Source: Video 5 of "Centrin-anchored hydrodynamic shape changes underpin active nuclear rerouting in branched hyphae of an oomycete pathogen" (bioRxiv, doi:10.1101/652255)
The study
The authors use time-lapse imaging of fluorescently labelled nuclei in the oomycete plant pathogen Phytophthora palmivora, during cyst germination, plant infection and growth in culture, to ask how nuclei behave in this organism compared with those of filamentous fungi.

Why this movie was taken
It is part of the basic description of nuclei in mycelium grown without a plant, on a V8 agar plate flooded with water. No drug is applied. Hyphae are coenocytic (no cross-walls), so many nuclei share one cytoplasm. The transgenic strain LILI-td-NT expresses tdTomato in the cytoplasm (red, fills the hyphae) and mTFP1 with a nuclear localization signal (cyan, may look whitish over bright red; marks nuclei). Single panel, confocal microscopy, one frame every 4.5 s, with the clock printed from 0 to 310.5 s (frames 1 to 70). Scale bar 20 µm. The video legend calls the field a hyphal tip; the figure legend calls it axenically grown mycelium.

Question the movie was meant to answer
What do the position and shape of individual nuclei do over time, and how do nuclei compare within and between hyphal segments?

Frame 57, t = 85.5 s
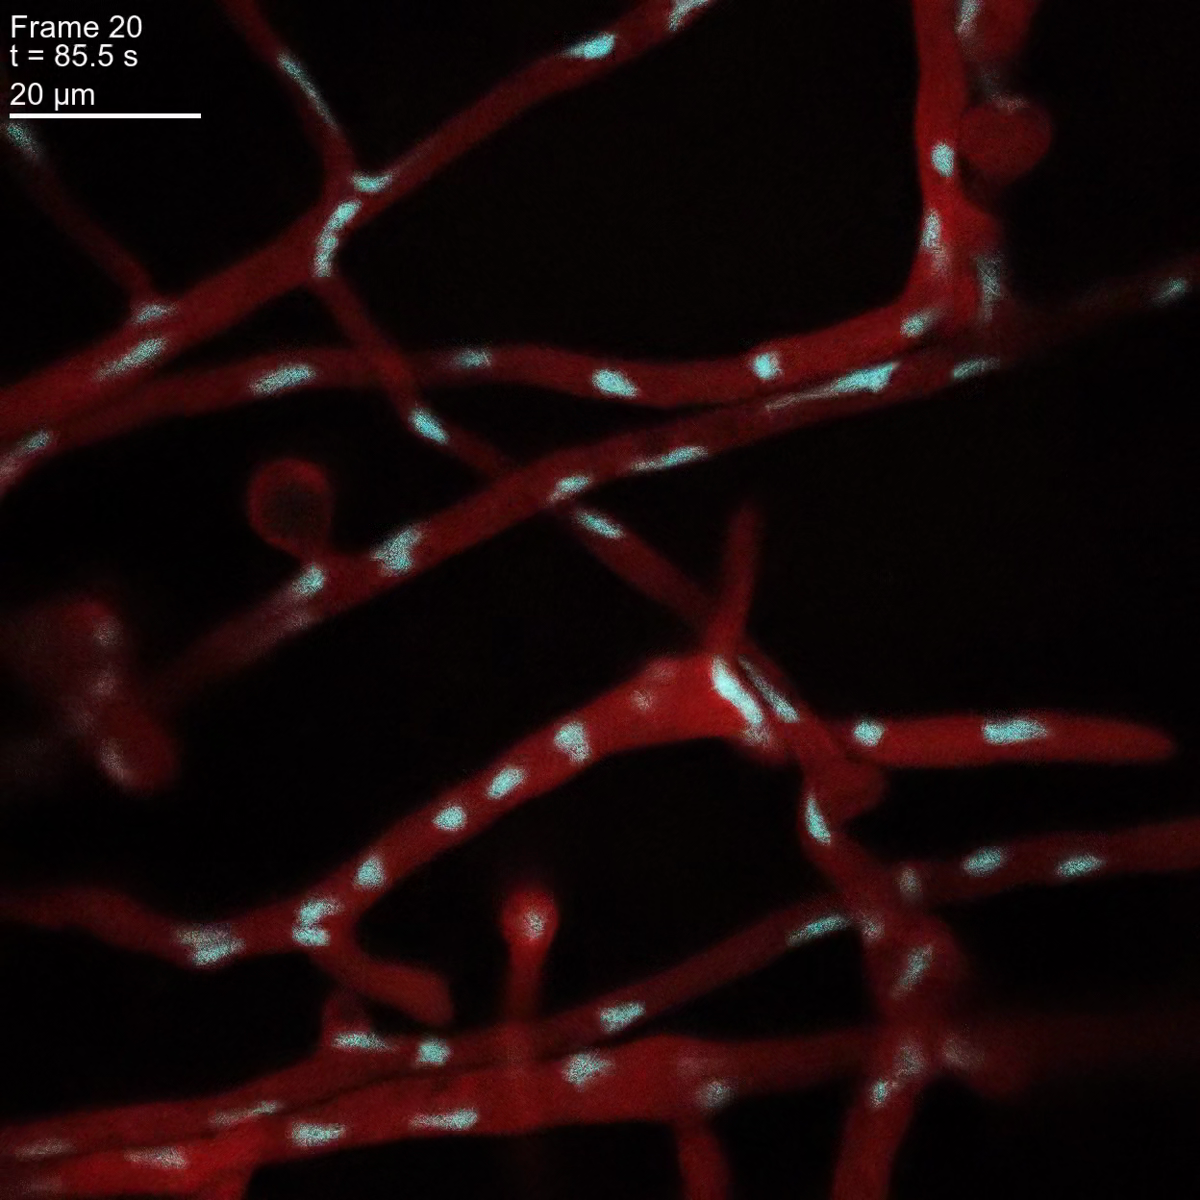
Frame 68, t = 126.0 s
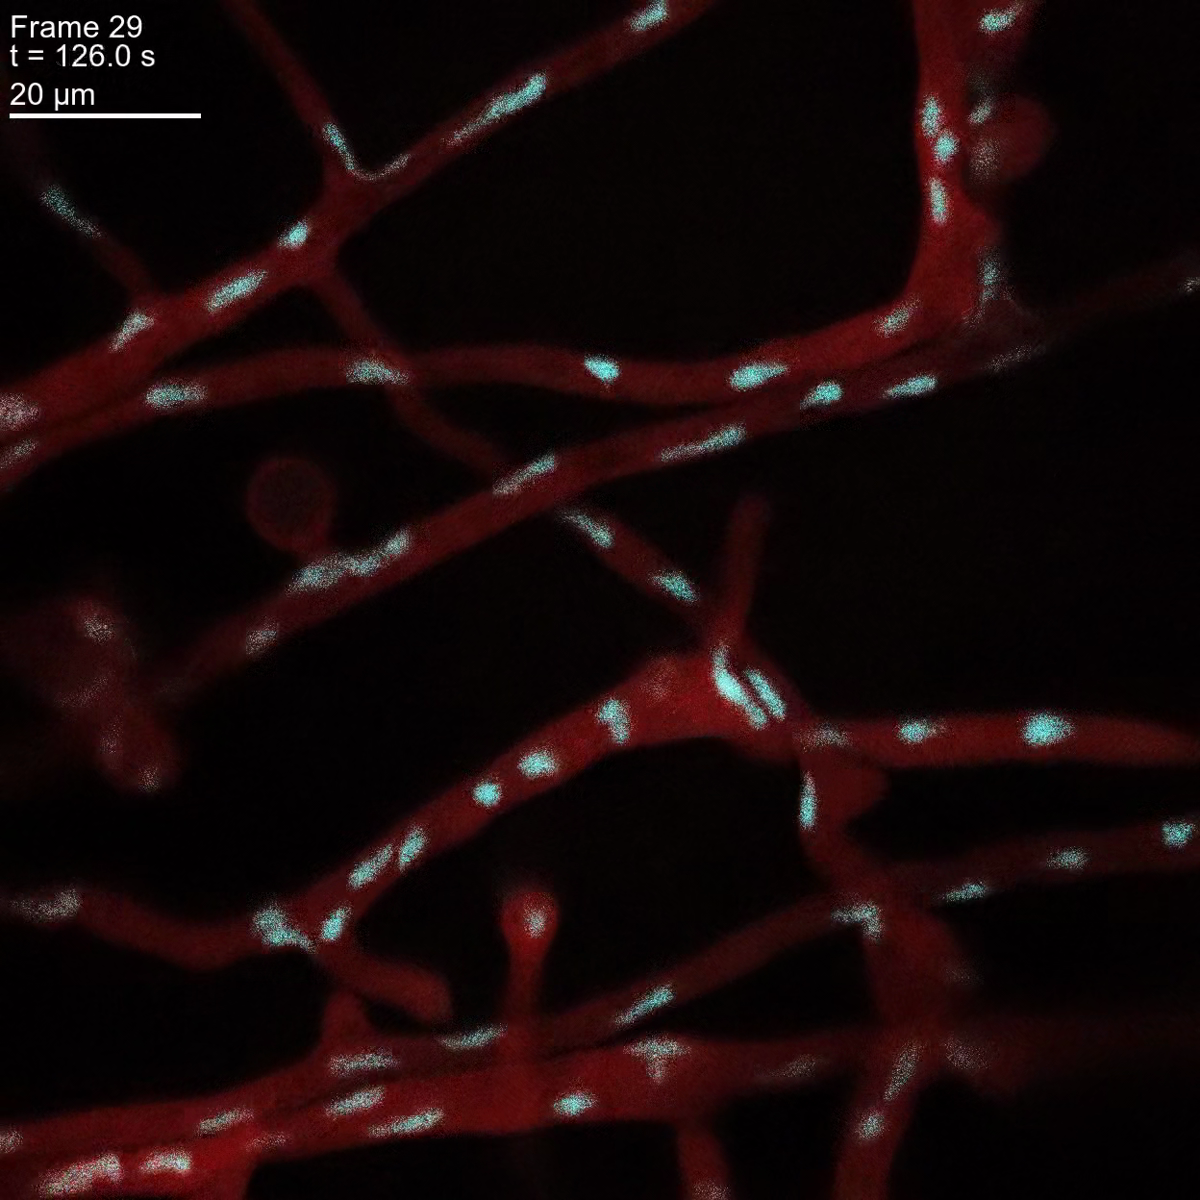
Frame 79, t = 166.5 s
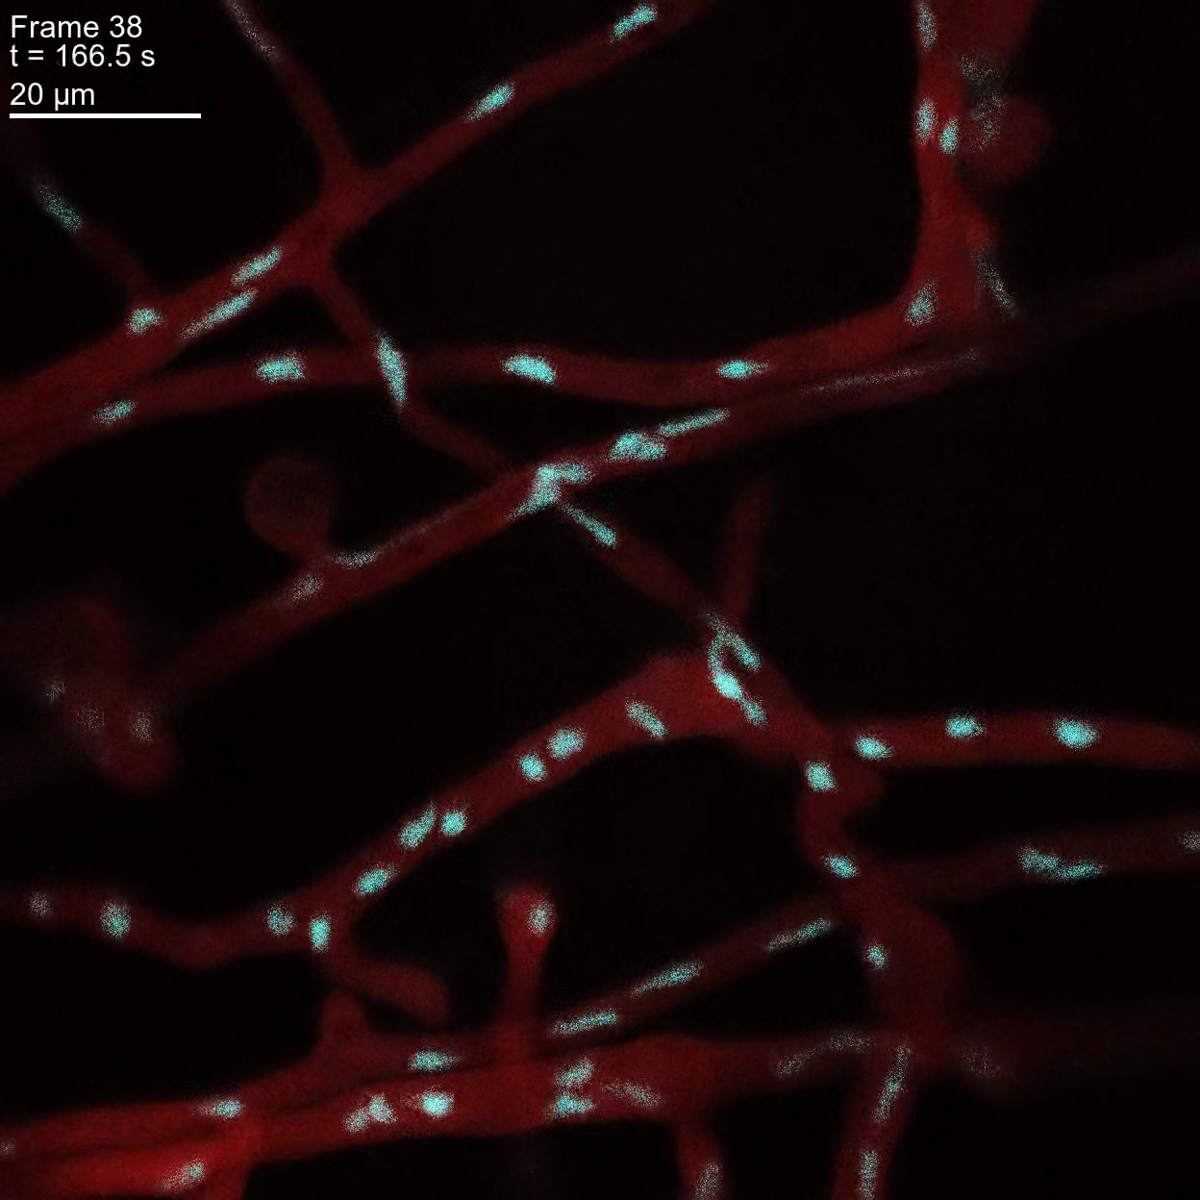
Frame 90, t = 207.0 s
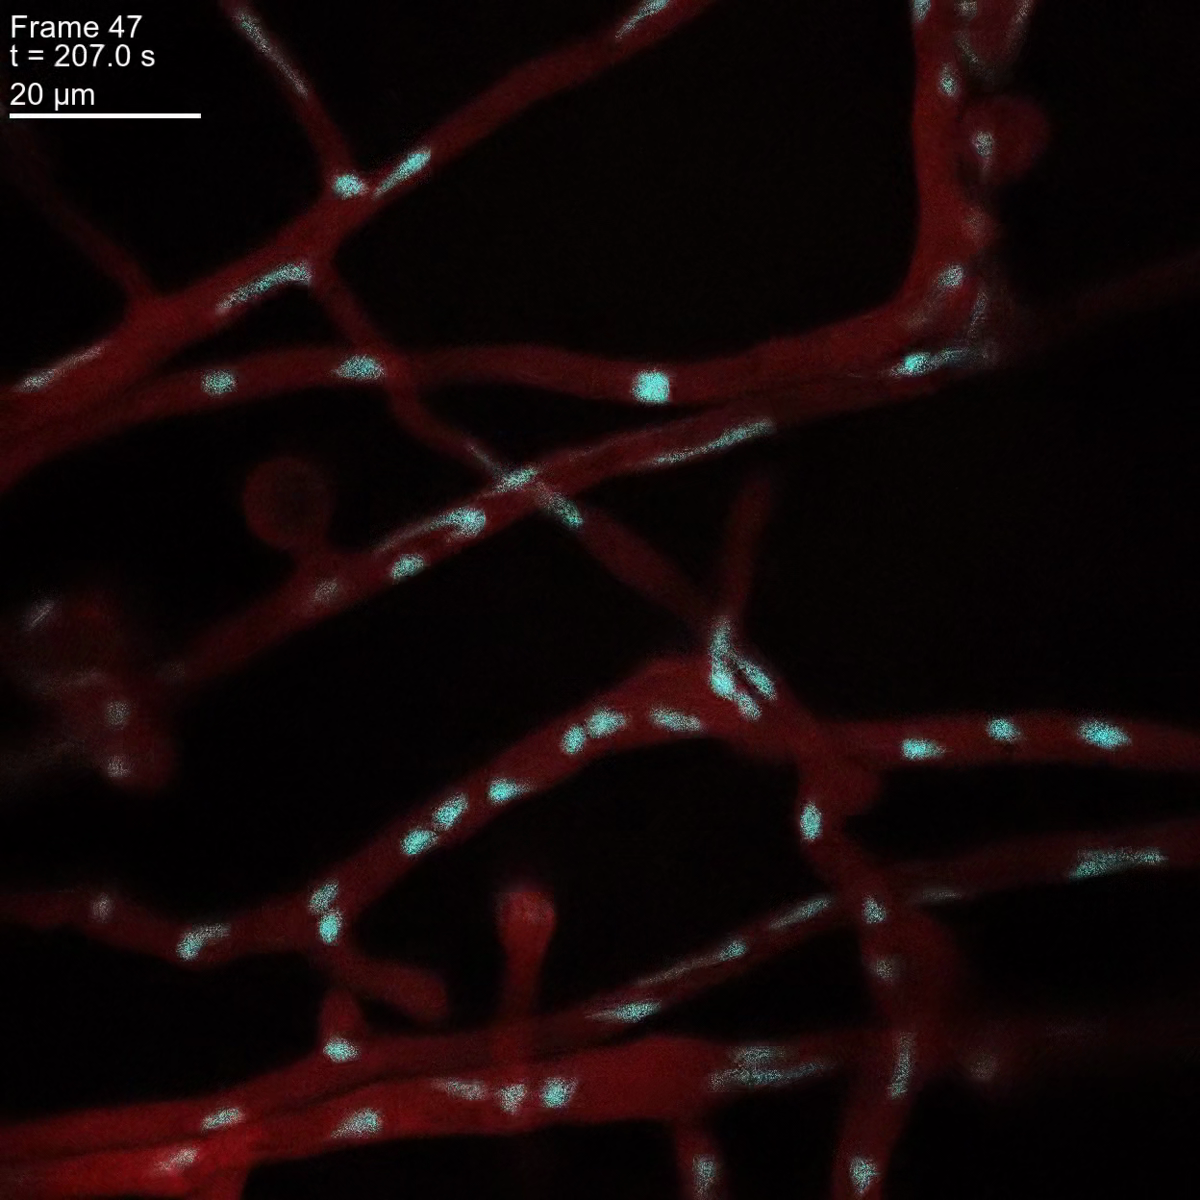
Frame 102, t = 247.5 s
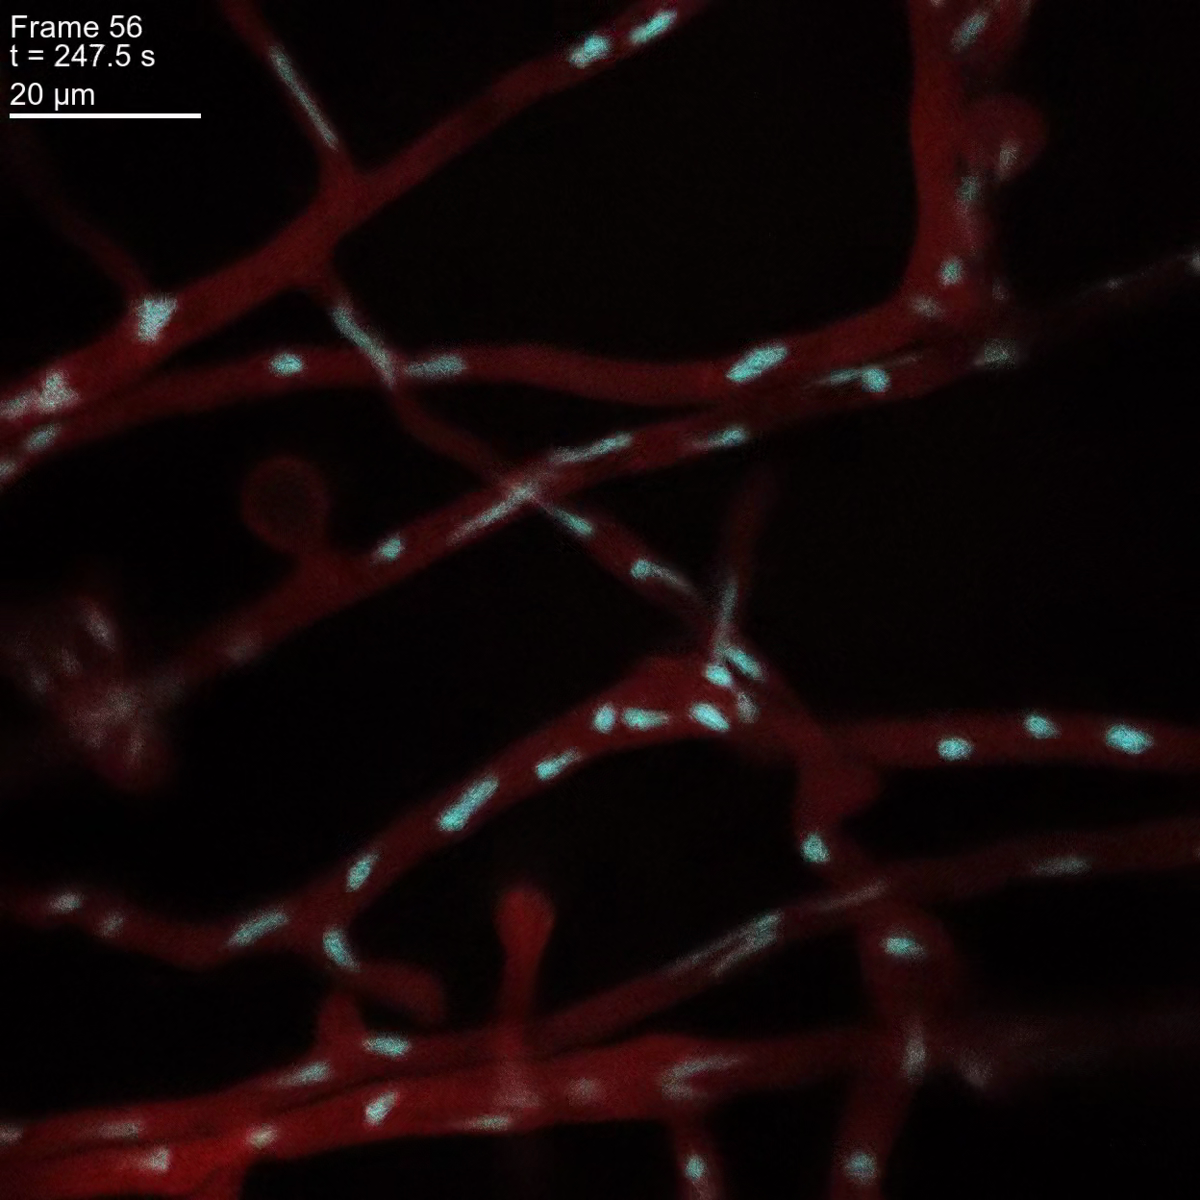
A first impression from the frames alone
Successive nuclei park at the same spot, one replacing the next. Seen: a nucleus backs up to lie beside the cluster (about 60-85 s) and stays until about 135-144 s. The next nucleus takes nearly the same place as the first leaves toward the descending neck, and stays there, creeping, until after 200 s. A third slows and overlaps there around 243-261 s. Inference: this part of the tube may hold nuclei one at a time, through a cytoskeletal anchoring site, a local dead-flow zone or a neck that passes one nucleus at a time. The notes describe the stops separately but do not treat them as repeated occupancy of one site. Identity is uncertain where bodies overlap the cluster.

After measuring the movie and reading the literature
Two nuclei pause nearby; no special site shown
Two of four nuclei seen in one stretch of a thin Phytophthora hypha paused there one after the other, but four of six visits went straight through and paired pauses also happened elsewhere in the same tube, so this looks like the already published stopping and backing-up of nuclei rather than a special parking place.

In this coenocytic hypha nuclei drift, slow, stretch and sometimes move backward. The first reader saw one place beside a neighbouring hypha's nuclear cluster hold three nuclei in turn. I traced the thin tube as a kymograph and counted visits to an 8.4 µm window there.

Two of six visits were holds. N1 crossed without stopping, turned back at 58.5 s, and was held from 85.5 to 135 s. N2 was held from 157.5 to 220.5 s, creeping over 5.6 µm rather than parking. Their nearest turning points are 1 µm apart. N3, the supposed third occupant, crossed in under 10 s and stopped beyond. A nucleus already there at the start left within about 9 s, and N2's second crossing was also a transit. There is one hand-over, with the window empty for about 22 s, so order and timing cannot be tested.

Some measurements favour the first reader. The window never held two centroids, against about six frames expected for independent nuclei. If the place had been fixed in advance, a second stop this close would have a chance of 5-25%. But the absence of double occupancy holds everywhere upstream of the neck, so it reflects spacing along the tube. Two different nuclei were also held for at least 45 s in other windows (34-42 µm; 68-80 µm). A coincidence this close somewhere in the tube arises in 73-83% of random placements. A preferred site is therefore neither shown nor excluded; a place that stops flow is contradicted by crossings at about 0.6 µm/s.

The events themselves are the authors' own. Fig. 4B shows N1's backward stretch at this place; Fig. 4D shows N3 approaching it. Fig. 8A proposes that nuclei anchor or back up until an emptied stretch is refilled. The three clear reversals agree in outline: each began with a wide upstream gap and ended with a narrower one. The test did not confirm it: circular-shift p = 0.13, gap-velocity r = -0.11, and forward motion in 28 of 57 wide-gap frames. I leave the cause as inference. No cytoskeleton, centrosome or flow marker was imaged in this movie, and identities are interpolated beneath a crossing hypha.

Video 7 shows, by eye, two nuclei slowing in turn at a branch junction while another passes; the other opened movies were not tracked. The nearest paper opened, PMC6775453, is the published version and already describes stopping, anchoring and backing up. What remains is two such stops close together in one tube. Many more passages, in 3D with microtubules or centrin labelled, would be needed to separate a preferred site from chance.

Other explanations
(1) Preferred anchoring site: for, 2 successive holds, turning points 1 µm apart; against, 4 of 6 visits transit, N2 wanders 5.6 µm, paired holds elsewhere. About 0.13. Decisive test (many passages, 3D, cytoskeleton label) cannot be run on this file.
(2) Dead-flow zone: against, crossed at up to about 0.6 µm/s by N1 earlier and N3 later. About 0.03.
(3) One-at-a-time passage: the window never holds two centroids, which agrees, but this is true of the whole tube upstream of the neck; two centroids do share 8.4 µm inside the neck (6 frames at 67.6-76 µm). As a tube-wide spacing effect it may contribute; as a property of this site about 0.05.
(4) Hypha-wide flow pulses: N0, N1, N2 speed up together at about 126-145 s, but pairwise velocity r runs from -0.51 to 0.51. May contribute.
(5) Overlap with the cluster: N1 is separated by a dark line and boundary; N2's outline is uncertain at frames 79-101, so its position there has unmeasured error.

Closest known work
PMC6775453, opened (passages): the published version of this preprint. Same movies, same stopping, backward movement and gap-filling model. What is left as new: only the pairing of two stops at about the same place (2 of 6 visits), which does not exceed chance in the tube-wide comparison.
PMC2694278, seen in search and not opened: cytoplasmic streaming and plugs in septate Neurospora; not used as evidence.
Five title/abstract searches found no report of successive nuclei using one site; closed papers were not covered.

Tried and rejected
Gap-driven reversal as an established cause: circular-shift p = 0.13, r = -0.11; kept only as inference.
My earlier argument that N0 and N1 run together in the neck and that N2 and N3 refute single-file passage: withdrawn; centroid co-occupancy at the site is 0 of 70 frames.
A site-specific residence peak: the peak is elsewhere.
Collective flow as the only cause.
Convergence of several nuclei at about 100 µm in the 'wavy' hypha kymograph, a possible second shared stop: the region is a bend where two tubes overlap and nuclei turn into another tube or leave focus, so it was not counted either way.
Duplicate frames, saturation and splicing as causes.

